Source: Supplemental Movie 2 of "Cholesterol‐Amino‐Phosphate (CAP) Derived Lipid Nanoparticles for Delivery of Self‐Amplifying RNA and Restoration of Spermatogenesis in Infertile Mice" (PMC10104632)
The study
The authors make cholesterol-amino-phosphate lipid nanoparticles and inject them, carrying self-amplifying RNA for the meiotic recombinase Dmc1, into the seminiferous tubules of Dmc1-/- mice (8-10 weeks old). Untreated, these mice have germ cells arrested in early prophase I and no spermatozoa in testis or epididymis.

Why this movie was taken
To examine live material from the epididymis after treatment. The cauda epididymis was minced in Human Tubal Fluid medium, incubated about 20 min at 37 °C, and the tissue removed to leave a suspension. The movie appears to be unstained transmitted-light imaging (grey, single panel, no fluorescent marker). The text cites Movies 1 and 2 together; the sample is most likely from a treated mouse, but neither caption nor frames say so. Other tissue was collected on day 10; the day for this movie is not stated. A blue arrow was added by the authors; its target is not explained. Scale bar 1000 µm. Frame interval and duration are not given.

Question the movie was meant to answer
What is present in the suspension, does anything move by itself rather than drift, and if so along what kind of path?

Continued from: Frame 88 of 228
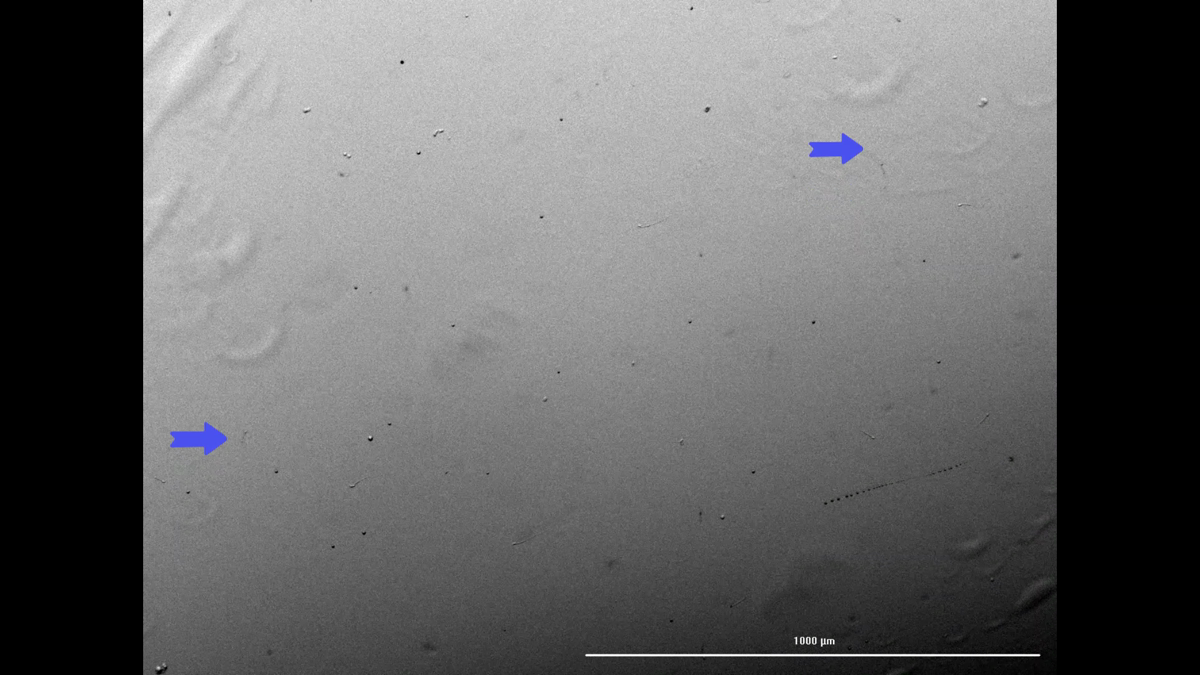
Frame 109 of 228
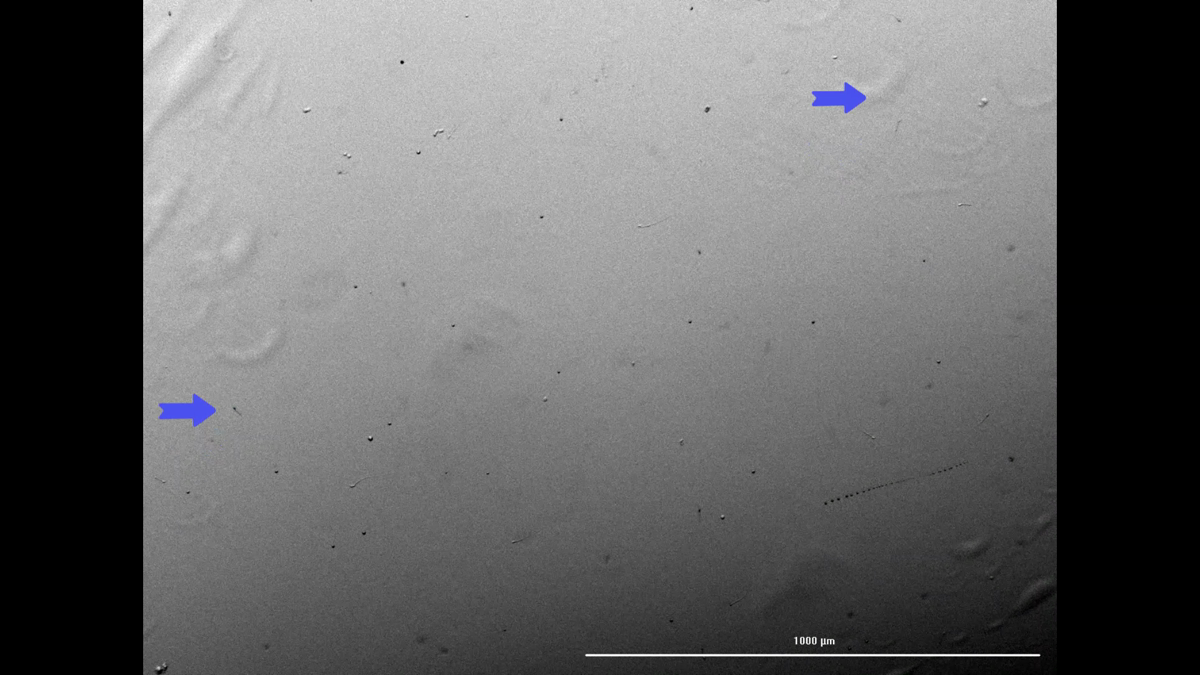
The second marked body can now be recognised as a sperm, which makes it a convincing second swimmer. Its curved outline advances about 25 and then 35 µm and sharpens into a compact leading head with some 60 µm of trailing tail. The head then shifts only about 10 µm as the visible tail swings oblique and shortens, probably because a flagellar bend yaws or rolls the cell partly out of focus.

The first sperm covers about 100 µm, again head first. Partway it swings almost across its path as a thin, shallow arc before returning close to upright, a little to one side of its former heading. A strong flagellar bend or a roll would produce such a brief yaw, and the path bends gently rather than staying strictly straight.

The two headings diverge, while blurred bodies share a drift of only about 10-20 µm. That drift has a sideways component opposite to the first sperm's, so one common current cannot explain both; dynein-driven propulsion is the better explanation. Another unmarked, blurred body also outruns the drift, by about 70 µm over the last two steps. Held views still preclude a speed or beat rate.

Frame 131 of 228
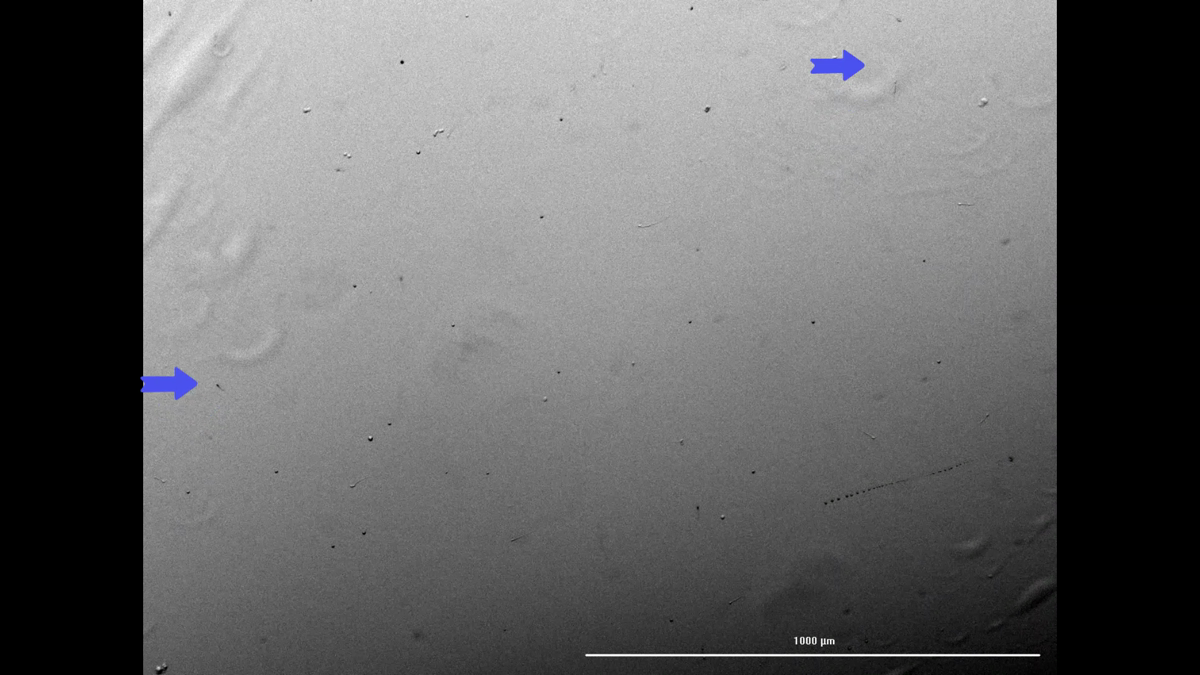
Both marked sperm keep making forward progress, which fits progressive swimming better than tethered wagging or drift. The first moves about 80 µm with its tail roughly in line behind it. The second moves about 60 µm in three uneven steps of roughly 10, 35 and 30 µm. Blurred bodies drift only about 10-20 µm, partly the same way, so flow adds to the travel but cannot supply most of it.

The second sperm's path wavers while its visible tail goes from oblique to nearly horizontal, almost vanishes, then returns oblique behind the head. Alternating flagellar bends probably yaw the cell and roll it, or carry it through the focal plane. In other work, fully hyperactivated mouse sperm make large asymmetric bends and turn sharply with little net progress; these paths look more progressive, but held images hide the beat.

An unmarked blurred body travels about 70 µm, several times the drift, and is probably another swimmer, while the body that had moved against the drift slows and fades, probably leaving the focal range. The clearest attached sperm keep their tail curves and show no beating.

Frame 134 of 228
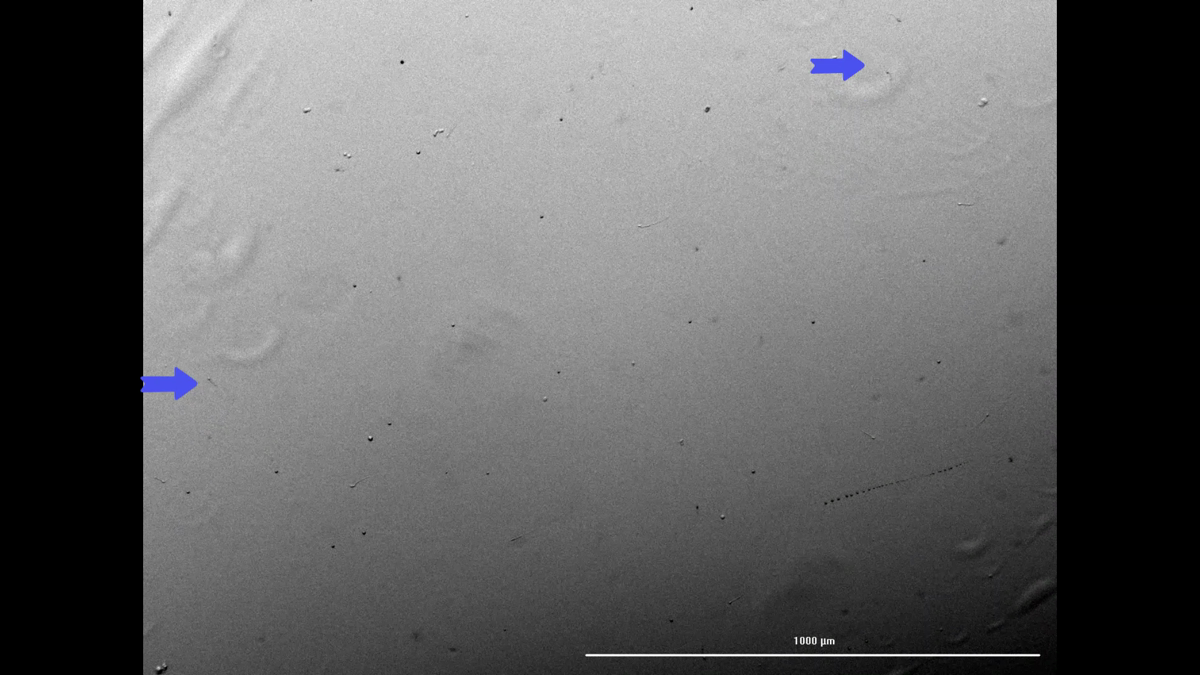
Both marked sperm swim another step forward, head first, probably driven by dynein-powered flagellar bending. The first advances about 25-30 µm and the second about 25 µm, while blurred bodies drift only about 5-10 µm and the attached cells stay in place. Flow therefore supplies a minor part of the travel, and the two headings still differ somewhat.

In the first sperm, the visible part turns from nearly upright to oblique behind a compact head and shortens, so the cell probably yawed or rolled, taking some of its tail out of focus. The second keeps its oblique tail in line behind the head but loses contrast, more likely from a change of depth or roll than from slowing. The clearest attached sperm hold head and resolved tail where they were, so they give no sign of tethered beating.

All this occurs in a single step after a held image, so it supports progressive motility without giving a speed or beat rate.

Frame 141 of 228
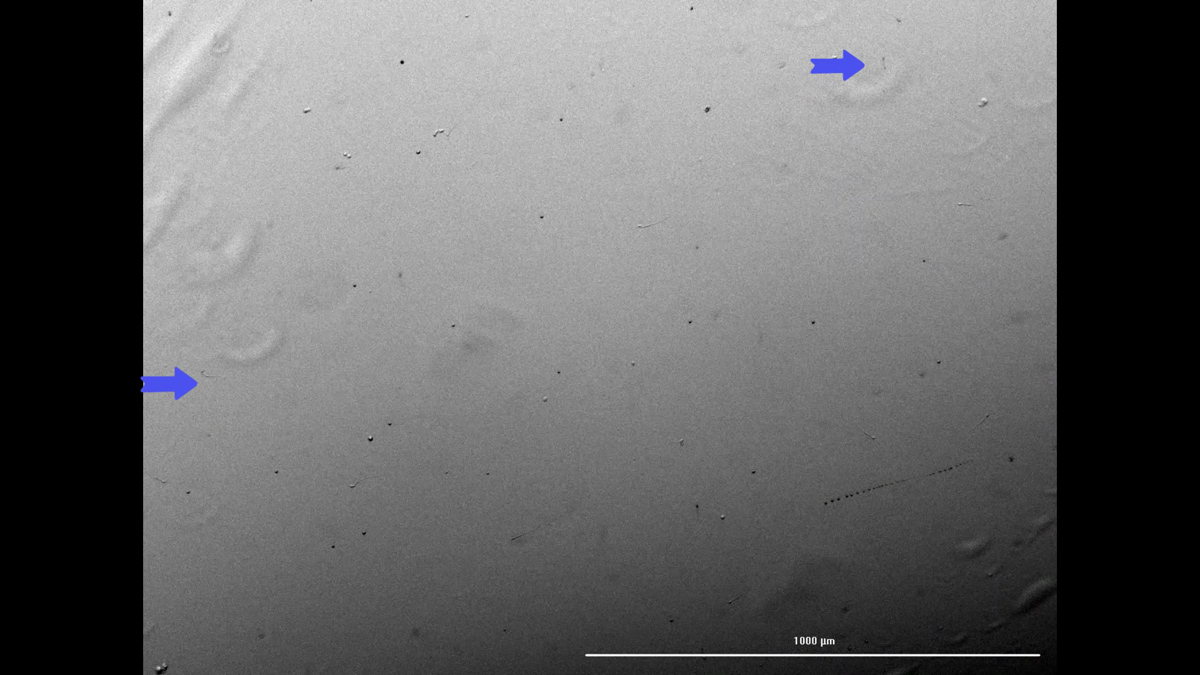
Both marked sperm swim another step forward, and their visible tails swing back as they go, as expected when dynein bends the flagellum first to one side and then to the other. The first sperm advances about 25-30 µm, and its visible part returns from oblique to nearly upright, reversing the previous turn. The second advances about 20-25 µm, head first, while its tail shifts from oblique to nearly horizontal behind the head. Each cell yaws or rolls but broadly keeps its heading, which fits progressive swimming rather than the sharp turning of hyperactivation.

Blurred bodies drift only about 5-12 µm, mostly in the forward direction and slightly sideways, whereas both sperm move against that sideways component. Flow may therefore assist them but cannot explain their paths. The attached sperm keep the same resolved tail curves, unlike the two swimmers beside them in the same fluid, so they are probably not beating.

All this happens in a single step after held images, so beat rate and speed remain unknown.

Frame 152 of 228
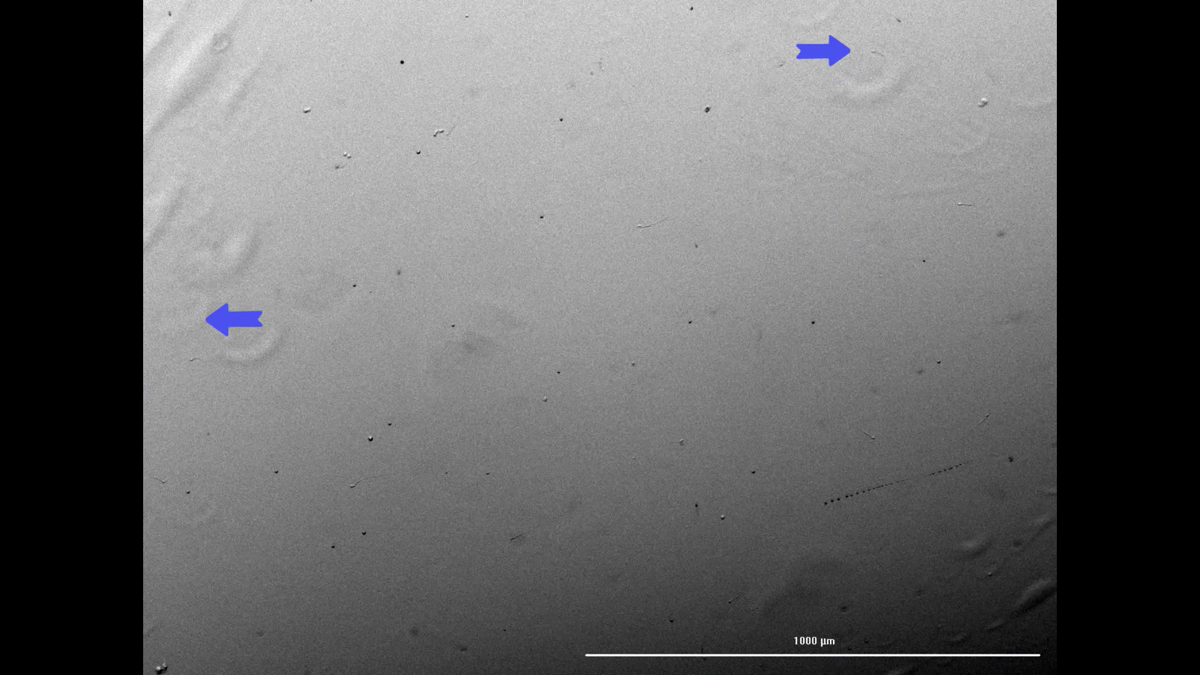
Both marked sperm swim another step, probably on dynein-driven flagellar bending, and the first yaws strongly, as it did once before around frame 97. Its visible part swings from nearly upright to a shallow, almost horizontal arc while the cell advances about 25 µm. A large bend on one side of the tail could yaw the cell this way, as could rolling that brings a different stretch of flagellum into focus. One step cannot show whether the heading has really changed.

The second sperm moves about 35-40 µm, continuing along its previous heading, with a shorter stretch of tail visible behind its head, probably because the cell rolled or changed depth. The authors' reversed arrow beside it does not mark a reversal of swimming.

Blurred bodies drift only about 5-10 µm, partly the same way, and attached cells stay in place, so flow is a minor contributor. Everything changes at once between held images, so beat rate and speed remain unmeasurable.

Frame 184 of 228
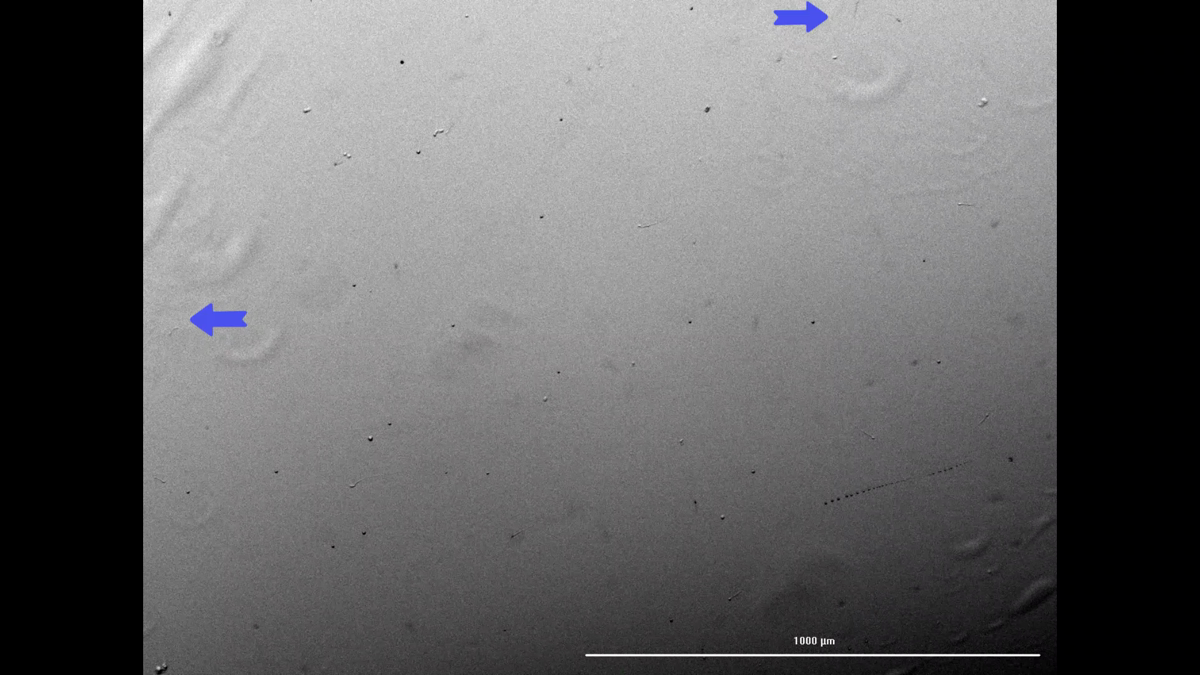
Both marked sperm keep swimming forward, and the strong yaw in the first one was not sustained. Its visible part returns to nearly upright, lies in a shallow arc again around frame 170, then swings upright once more as the cell almost leaves the field, having travelled about 110-115 µm. The shallow arcs are therefore probably recurring yaws or rolls on an otherwise forward path. In other work, rolling mouse sperm turn an asymmetric beat into a roughly straight mean path [PMC4354980].

The second sperm advances about 75 µm, mostly in two larger steps of roughly 30 and 40 µm with little travel between or afterwards. Its visible tail goes from nearly horizontal to steep, then leans to one side, the other and back. Dynein-driven bends alternating across the flagellum, with some rolling, would swing the cell like this while leaving a net forward path.

Blurred bodies drift about 10-25 µm in broadly the same direction, so flow assists both cells but falls well short of their travel. A small flickering body near the lower boundary goes sideways the other way, by about 25 µm, and may be another swimmer. Attached sperm keep their tail curves. Held views still prevent a speed or beat rate.

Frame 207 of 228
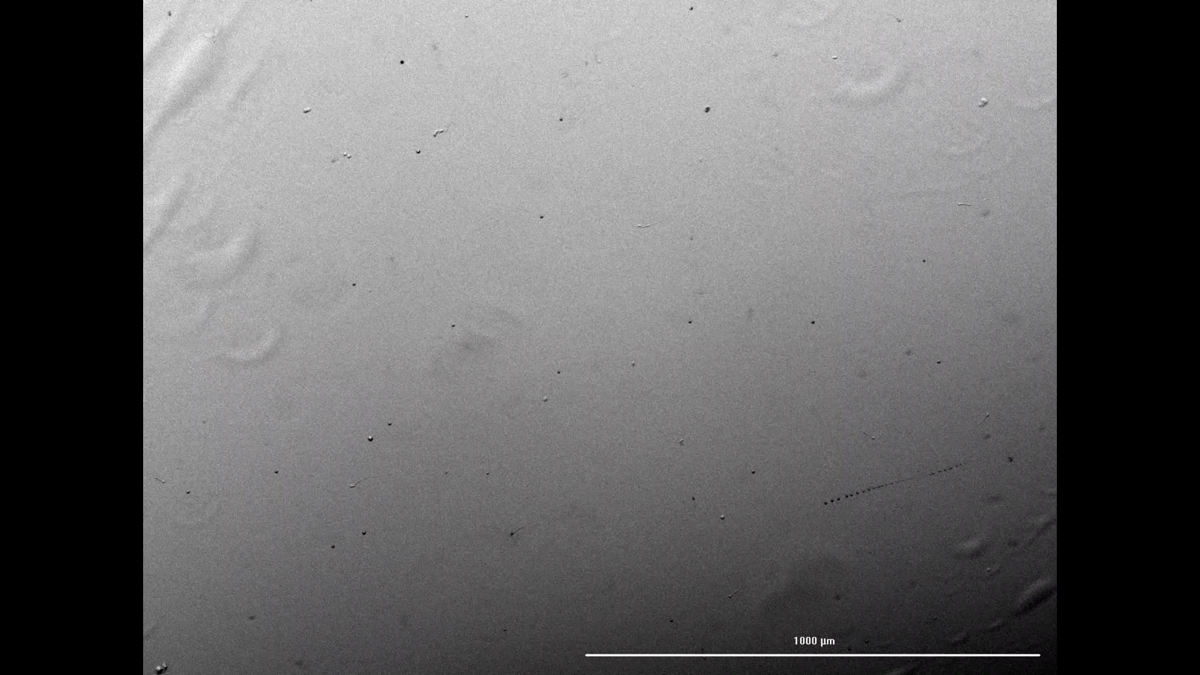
The second marked sperm swims out of view, keeping up its forward progress until it is lost. In two steps of roughly 30 and 35 µm its compact head leads, and in a third of about 25 µm only a trace remains at the field boundary. As it goes, its head darkens and its short visible tail swings from one side to the other, then steeply behind the head. Alternating dynein-driven bends that yaw or roll the cell would produce this, and its heading veers in the middle step before partly returning. Blurred bodies drift about 15-30 µm over the whole interval in a broadly similar direction, so flow helps but cannot supply most of its roughly 90 µm.

The first sperm, already at the boundary, has also gone, most likely by swimming out. Neither disappearance suggests lost motility. An unmarked body near the upper boundary covers about 80 µm, outrunning the drift, and sharpens into a compact leading end with faint material trailing, so it is probably another swimming sperm.

The attached sperm stay in place with unchanged resolved tails, so they still show no beating.

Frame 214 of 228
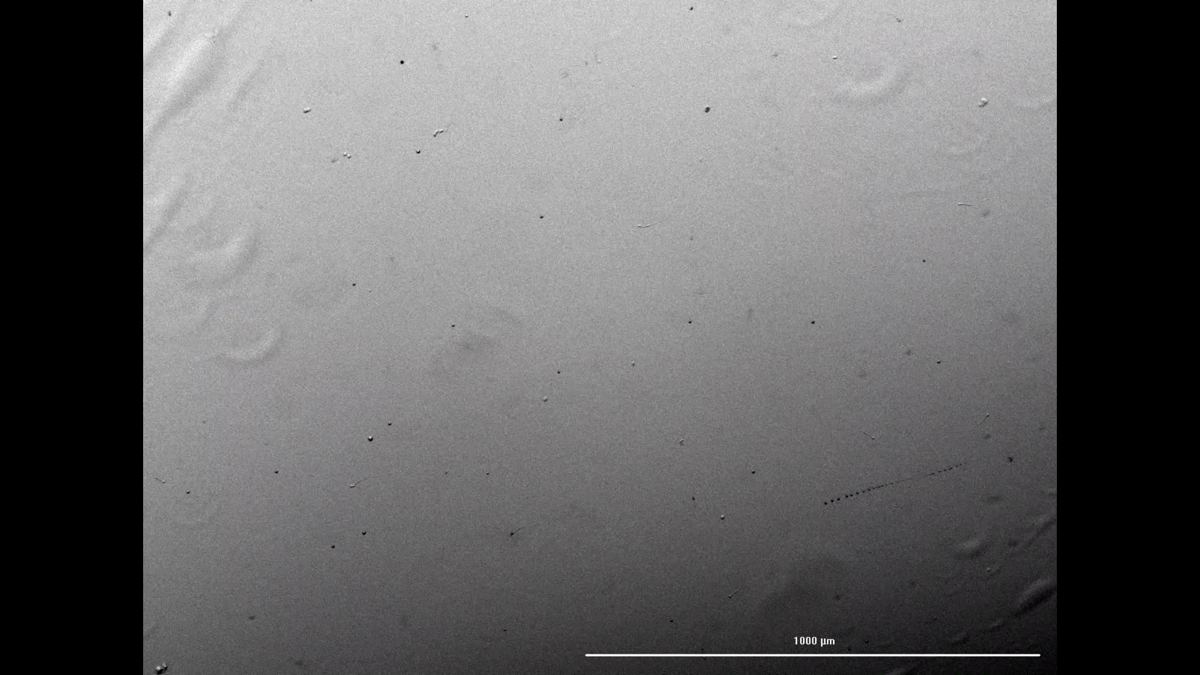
The sperm suspension does not visibly change over this interval. The rounded cells stay put, and even the blurred bodies that had been drifting in the fluid hold their positions. Residual flow and swimming would hardly stop together, so this is almost certainly another held image, and it does not show that any flagella have run out of ATP or that dynein motors have stopped.

No new swimmer enters, and neither marked sperm returns to the field. The evidence for self-propulsion therefore still rests on their earlier head-first travel past slower-drifting neighbours, and on the unmarked body that moved against the drift. The cells left behind are mostly compact and rounded, with a few attached sperm whose tails keep the same curves here as in earlier, separate views. The tapering row of dots among them also stays fixed and is probably a mark on the dish, so it should not be read as a sperm's path.

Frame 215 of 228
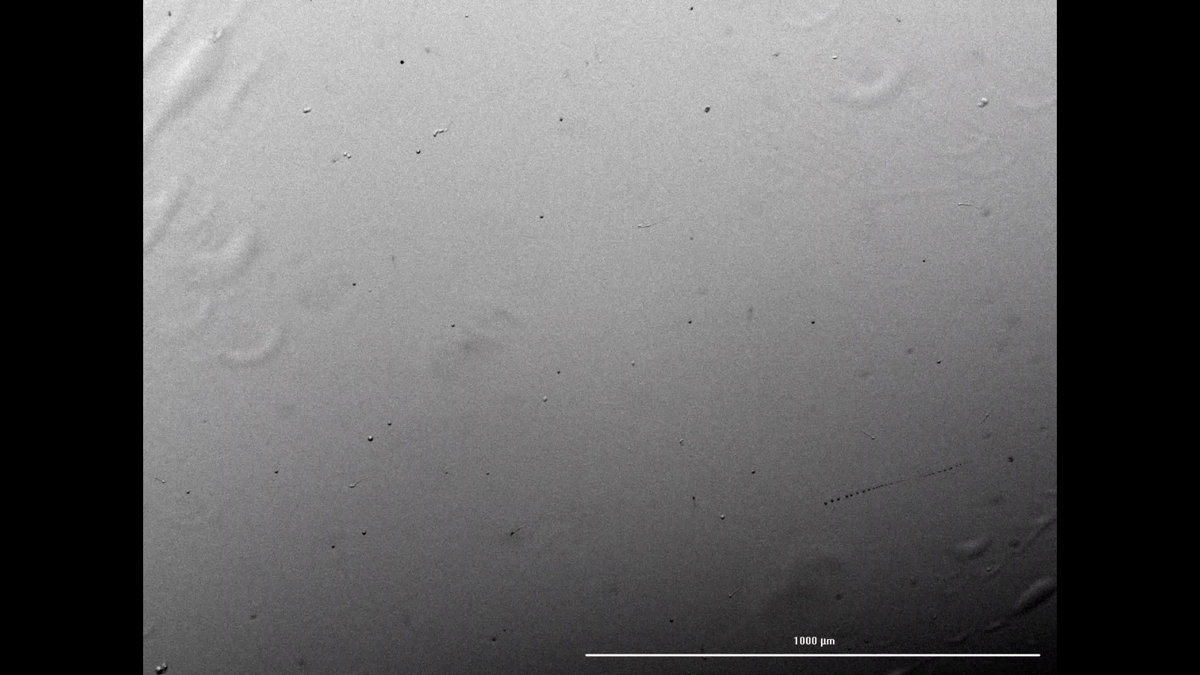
Movement returns to the suspension with the new view, but the attached sperm still do not visibly bend their tails. The clearest ones keep head and resolved tail within a few micrometres of where they were, and the apparent gain or loss of faint distal tail is no larger than the image noise. A live tethered mouse sperm would be expected to sweep its tail, so these cells are probably dead, short of ATP or otherwise immotile, although very small tip movements would go unseen.

Most of the blurred bodies I can match drift only about 5 µm. The unmarked, sperm-like body near the upper boundary shifts about 15-20 µm and now shows a thin trailing extension to one side, as a yawing sperm would. A small body near the lower field boundary regains contrast about 20 µm from its last faint position, moving sideways against the usual drift; it may also be swimming, but no head or tail is recognisable.

The return of movement supports reading the preceding stillness as a held image. One step gives no beat rate.

